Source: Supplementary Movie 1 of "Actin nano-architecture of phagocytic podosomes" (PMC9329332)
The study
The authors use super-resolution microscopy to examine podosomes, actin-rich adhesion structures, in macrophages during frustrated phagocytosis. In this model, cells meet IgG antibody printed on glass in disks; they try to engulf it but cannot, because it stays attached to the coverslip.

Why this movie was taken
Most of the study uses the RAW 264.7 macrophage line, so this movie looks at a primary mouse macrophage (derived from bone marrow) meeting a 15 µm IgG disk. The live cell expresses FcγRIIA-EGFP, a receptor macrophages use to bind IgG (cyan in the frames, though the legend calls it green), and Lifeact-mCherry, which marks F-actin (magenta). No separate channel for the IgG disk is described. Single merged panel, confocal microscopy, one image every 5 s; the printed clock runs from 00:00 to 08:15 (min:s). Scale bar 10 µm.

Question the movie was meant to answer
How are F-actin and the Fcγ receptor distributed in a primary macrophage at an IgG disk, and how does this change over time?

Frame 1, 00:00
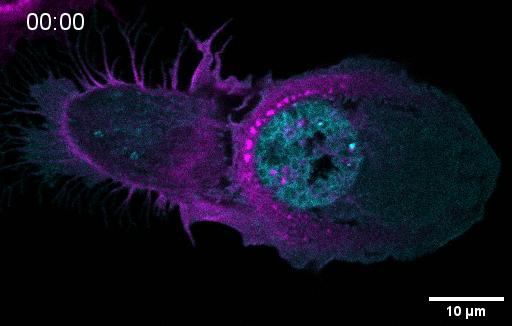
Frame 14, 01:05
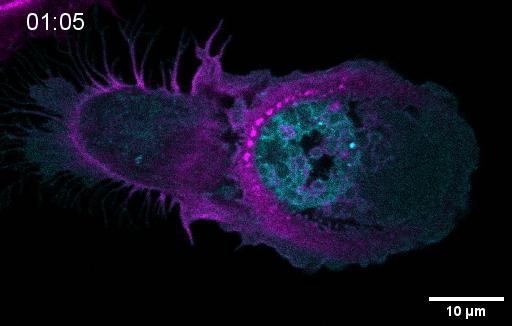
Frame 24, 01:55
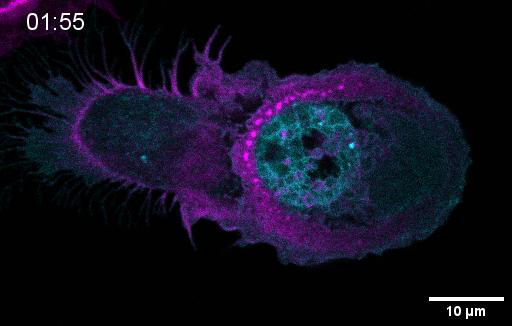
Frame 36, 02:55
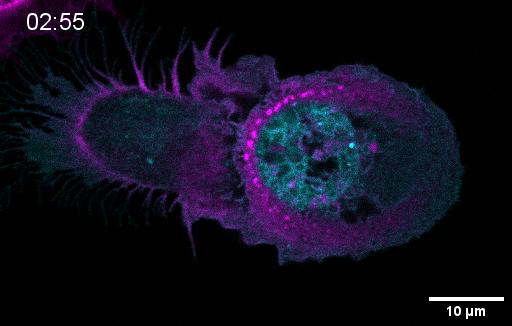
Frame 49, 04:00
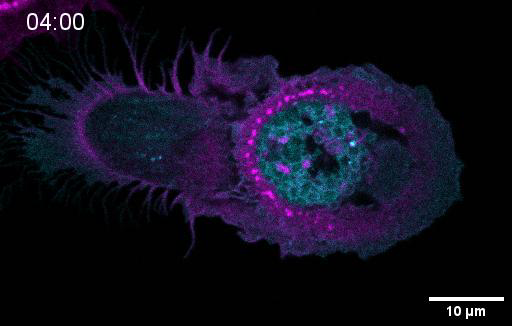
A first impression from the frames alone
Podosome arc first runs off at a tangent to the disk and is later replaced by a concentric ring. Frames: early cores hug the receptor patch only along the original side. At the upper end a distinct core, clearest about 01:55-02:55, sits roughly 3 µm outside the receptor edge, in the actin band running toward the lamella. Isolated lower cores are also well outside the patch. The upper outlier keeps its place for about two minutes and then fades, while later cores appear nearer the disk, giving a tight curved row by 05:45-07:40. Inference: early podosome sites may follow an existing actin band or the cell's shape, and only later conform to the IgG edge, by core turnover more than sliding. The boundary would then select and stabilise podosomes instead of being the only place they start.

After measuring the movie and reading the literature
Podosomes start off-target, then new ones ring it
In one macrophage closing around an antibody disk, ten clear podosomes first seen about 2 to 3.6 µm outside the receptor patch all disappeared as tracked spots before reaching the final ring, which is made mostly of podosomes that appeared nearer the disk as a broad actin band closed onto it.

What could not be tested comes first. The antibody was not imaged, nothing was perturbed, and this is one primary cell on one disk, so cause is open. Within the upper sector alone (8 cores) core distance did not follow the actin band.

A macrophage feeding on an antibody disk it cannot lift rings it with podosomes, small actin-rich adhesions. The first reader saw the early row leave the disk at its ends and later become a neat ring. That is correct. The receptor patch is an almost fixed circle of radius 7.0 µm. On the original side podosomes stay about 1 µm outside it. Elsewhere they begin at about 2 to 2.7 µm, with outliers at 3.1 and 3.6 µm, and finish at 0.5-0.8 µm. The conspicuous upper outlier lasts at least four minutes, longer than stated, and creeps 0.4 µm inward before fading.

How does the ring form? Of 35 strong podosome tracks off the original side, ten began more than 1.8 µm out. All ten ended during the film and none was tracked to the ring. In six no successor appeared close by; in four a nearer podosome was already present. Two cases could still be read as sliding. Slow inward drift is also real: 33 of 35 tracks lean inward, and drift accounts for about a fifth of the change on the far side and two fifths below, with wide error. So 'turnover more than sliding' holds, but not turnover alone.

The diffuse actin band, measured with podosomes removed, moves from 4-6 µm out on the flanks to about 1 µm. Podosome distance at first sighting follows it even after allowing for time and sector (partial 0.50, 35 tracks).

Does the edge stabilise podosomes? Ten of ten outer tracks ended against six of 25 nearer ones (permutation p 0.011). But the band leaves the outer zone at the same time, the contrast weakens among tracks born before frame 71, outer lives were not short in absolute terms, and an earlier, noisier test found no difference. I leave this as possible.

Movie 2, a macrophage-line cell, shows one stationary outer core that fades as a ring forms: one of one testable movie.

The paper uses this film only to say primary cells make similar podosomes, and defers formation dynamics. The nearest opened precedent is osteoclast podosome clusters becoming rings and belts. What remains new is the measured loss of off-edge podosomes as a ring forms at a ligand edge.

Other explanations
1. IgG extends beyond the receptor patch. Nominal radius 7.5 µm against 7.0 measured; in the paper IgG exceeds receptor by 0.15 µm on small disks. This could explain about 0.5 µm, not 2-3.6 µm; the final ring is about 0.8 µm out nearly all round. IgG is unlabelled, so not excluded. About 8%.
2. Sliding of the same cores. 0 of 10 clearly arrive, 2 of 10 ambiguous; drift is real but slow (0.07-0.19 µm/min) against band movement of 0.33-1.79 µm/min. As the main route, about 15%.
3. The edge stabilises cores directly, rather than the band carrying the permissive zone. Survival contrast supports it (10 of 10 ended against 6 of 25), but the timing confound cannot be separated in one film. About 40%; can coexist with the band account.
4. Outer cores are ordinary adhesion podosomes unrelated to IgG. Not excluded; about 30%, can coexist.
5. Tracking breaks, focus or noise. Strong cores exceed the null; the fixed spot is stable; red intensity falls under 5%. Kymographs show gaps or overlap for most outer cores. A small focus change is not excluded. About 5% for the main result.

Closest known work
Nearest opened: PMC5979552 (passages; osteoclast review): podosome clusters become rings then belts within a 'podosome field', with actin flow independent of core turnover. Same: collective pattern changes apart from core movement. Left as new: a ligand edge, and outer cores ending (10 of 10) while the ring forms nearer that edge.
PMC9329332 (source; most text and Fig. 1): same film; ring just beyond IgG, no off-edge precursors.
PMC9560619 (passages): same system; Cdc42/GAP models of rosettes around a symmetric disk, one needing a prior ring. No arc or off-edge stage in passages read.
PMC8585483 (passages): actin teeth on beads move forward together at about 5.6 µm/min, a few stay behind. Here cores mostly fade rather than travel.
PMC12111861 (passages): circular actin waves on uniform IgG; no podosome-to-edge distance in passages read.
PMC13142426 (passages; preprint): single podosomes precede a ring on beads; no edge-distance measurement in passages read.
PMC9255968 (opened; one passage returned, not informative). PMC1779809, PMC5897098: search openings only, not opened.

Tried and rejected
First tracker mixed in lamella texture; replaced. My first lifetime test used a noisy threshold and dropped tracks still alive at the end; it showed no edge effect. The censored test on strong tracks does, so my earlier statement of 'no support' is withdrawn, with its confound kept. Upper-outlier box in a check was wrong, redone in a check. Circle fit for frames 91-100 dropped. Right-sector decomposition undefined in a check, redone in a check. Pure sliding rejected; a small sliding share kept. Tracking breaks checked by neighbours and kymographs.

